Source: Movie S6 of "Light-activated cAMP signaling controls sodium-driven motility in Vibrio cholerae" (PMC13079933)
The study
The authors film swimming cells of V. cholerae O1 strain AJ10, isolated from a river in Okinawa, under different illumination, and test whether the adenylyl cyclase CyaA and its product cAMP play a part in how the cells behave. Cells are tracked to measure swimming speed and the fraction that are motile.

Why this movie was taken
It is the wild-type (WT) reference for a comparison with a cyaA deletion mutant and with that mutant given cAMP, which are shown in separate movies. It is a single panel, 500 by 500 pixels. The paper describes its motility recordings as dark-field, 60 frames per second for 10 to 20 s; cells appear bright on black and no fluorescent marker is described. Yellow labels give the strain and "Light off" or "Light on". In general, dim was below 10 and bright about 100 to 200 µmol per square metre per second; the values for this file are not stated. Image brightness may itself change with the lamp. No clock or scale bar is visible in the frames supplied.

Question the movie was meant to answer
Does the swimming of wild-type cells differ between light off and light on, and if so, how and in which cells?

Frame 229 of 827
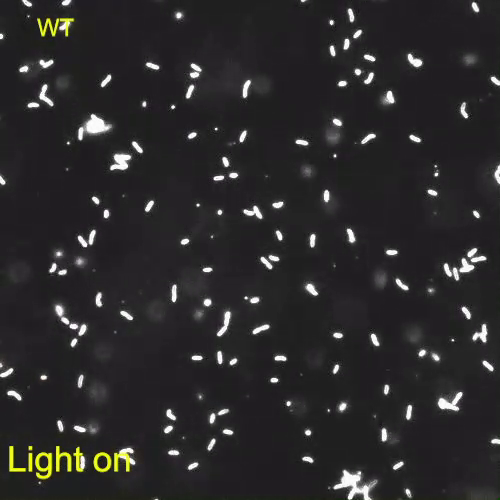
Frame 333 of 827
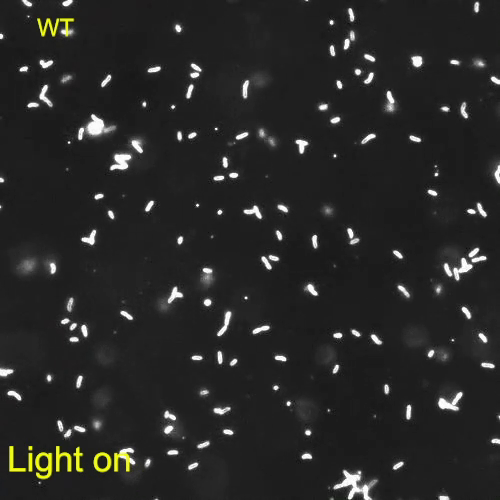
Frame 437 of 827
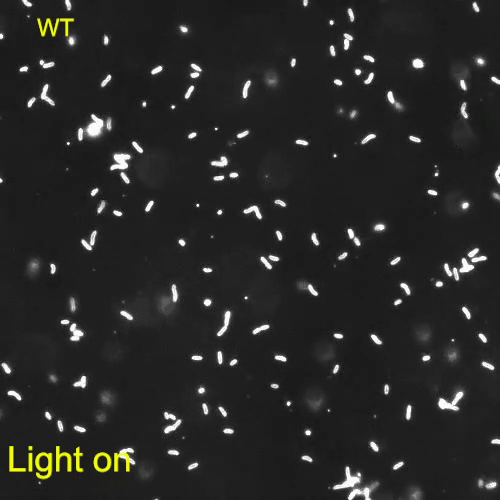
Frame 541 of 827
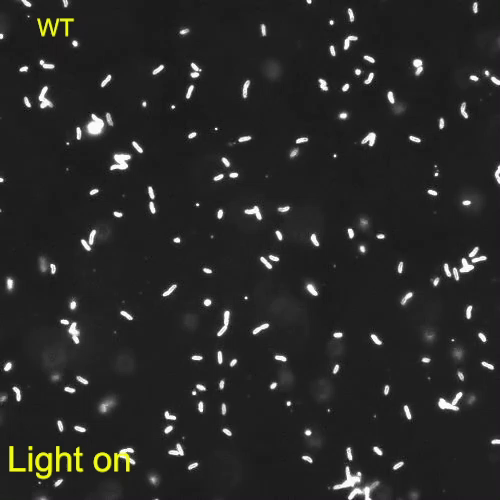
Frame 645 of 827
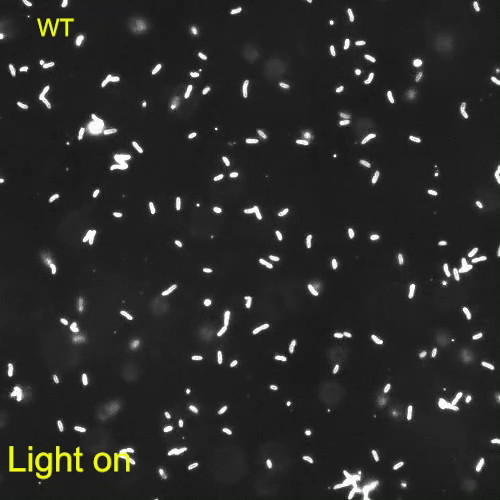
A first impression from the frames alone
Swimming speeds up about a second after labelled light and then relaxes while the light stays on. The earlier tracking gave a median near 24 body lengths per second in the dark, about 30 over frames 251 to 397, and 25 to 26 from about 6.6 s, assuming 60 frames per second. A rise that fades under constant light would look more like an adapting, sensory-type response or a brief change in motor energy than a sustained gain in motility. The delay of seconds is too short for CRP-driven gene expression to be the easy explanation. A fast cAMP effect, a direct effect on ion supply, heating, or faster cells swimming in are all possible. Track pieces are few and not independent, so the size and the decay are both modest evidence.

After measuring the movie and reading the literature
Apparent speed-up starts when the movie skips images
The bacteria seem to speed up about a second after the light comes on, but at that moment the movie file begins moving through about 13 camera images for every 10 shown, and dividing that out removes the rise, although a slowing of about a fifth a few seconds later remains unexplained.

The decisive test, camera timestamps from the raw recording, could not be run. What follows concerns this supplementary file.

Wild-type cholera bacteria in this movie appear to swim faster about a second after the light comes on and then slow while it stays on. Per file frame this is real: 4.6 pixels in the dark, 6.3 over frames 251-350, about 4.6 later.

The rise is abrupt. At about frame 250, some 80 frames after the lamp transient, swimmers begin to move in one shared rhythm of long and short steps that repeats every ten frames and differs by about three to two. It is present in 31 of 32 tracks over frames 251-400 and 4 of 42 in the dark. Separate bacteria are unlikely to keep a common beat; a file that skips camera images would show one. The best fit is 13 images per 10 frames, and the rhythm lasts to the end, with a phase slip.

Eight cells were followed across frame 250, and were compared with a template made from other cells. Five kept nearly their old stride on short steps (1.03-1.27 times) and covered 1.50-1.66 times as much on long ones. Two others slowed and one was barely moving. Dividing by 1.3 leaves no rise over the dark in six of six analysis settings (p=0.12-0.57).

The fall is different. The rhythm does not change there, so skipping cannot cause it. After frame 397 cells are about a fifth slower than at 251-350 in six of six settings, and slower than in the dark in five of six. Windows were chosen afterwards, a scan-corrected test gave 0.002, 0.004 and 0.16, and more slow swimmers are in view later. I lean towards a changing mix of cells; the cause is untested.

Evidence against my reading: jitter of stuck cells, a possible clock, fell slightly across frame 250 instead of rising, and its intervals cover both accounts. The camera may have run faster, with the file in true time, in which case a gain of about 30% is real. I give skipping about 83%.

The mutant file has mostly even steps, from few cells; the mutant-plus-cAMP file doubles its step every tenth frame, 19 of 19. Both wild-type light movies S1 and S2 are faster in light per file frame, with uneven cadence.

The paper reports a sustained gain of about 30% and no transient. Nothing here tests its own measurements or shows intent. Comparing speeds between these files needs timestamps.

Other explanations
1. The camera truly ran about 30% faster from frame 250 and the file keeps true time (about 13%). For: jitter did not rise; the paper reports about 30% (Fig. S2). Against: stated 60 fps and 10 ms; onset after the brightness change; 5 of 8 cells would need to gain the camera's own factor at the same moment.
2. Adapting sensory or motor-energy response as the cause of the abrupt rise (about 2%). Against: 3:2 stepping shared by 31 of 32 tracks; the paper plots speed sustained for 600 s. For the fall alone it is possible (about 10%).
3. Change in the mix of swimmers. For the rise, against: same-cell steps. For the fall (about 60%): slow points per frame go from 0.44 at 251-350 to 1.0-1.7 later and total counts change; within-track slopes at 350-645 are near zero, 36 tracks. Against: the fall persists with strict straight-path filters (3 of 3).
4. Heating, oxygen loss or light damage for the fall (about 30%): untested.
5. Detection or exposure artefact: three thresholds agree, brightness flat from about frame 253.

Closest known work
PMC13079933 (source paper, opened; the only paper opened). Same: strain, lamp change, a rise of about 30%. Differs: it reports a sustained gain. Left as new: the uneven time base of this supplementary file, a technical point, and an unexplained slowing after about frame 350.
PMC6092124 (photokinetic E. coli) and PMC4398553 (V. cholerae hypermotility): seen only as search results, not opened, so no comparison beyond their abstracts' openings. Two searches found nothing closer.

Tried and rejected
My first same-cell test used long/short labels partly derived from the same cells; replaced with a template from other cells. My first draft said seven cells matched; it is 5 of 8. Strict whole-track filter lost circling cells. Stuck-cell jitter as clock: undecided, though it senses long vs short steps (1.3-1.6). Even frames not available, so ratio known only modulo 0.5; the 3:2 step size selects 1.3. S7 even steps rest on 89 steps (16 dark, 73 light), 4 of them off by >20%; at every second frame an integer or half-integer ratio would be invisible there. S1 dark and light amplitudes (about 1.7, 1.5) would fit ratios 0.8 and 1.3, not claimed. First S1/S2 run gave no output; S4 tracking failed.

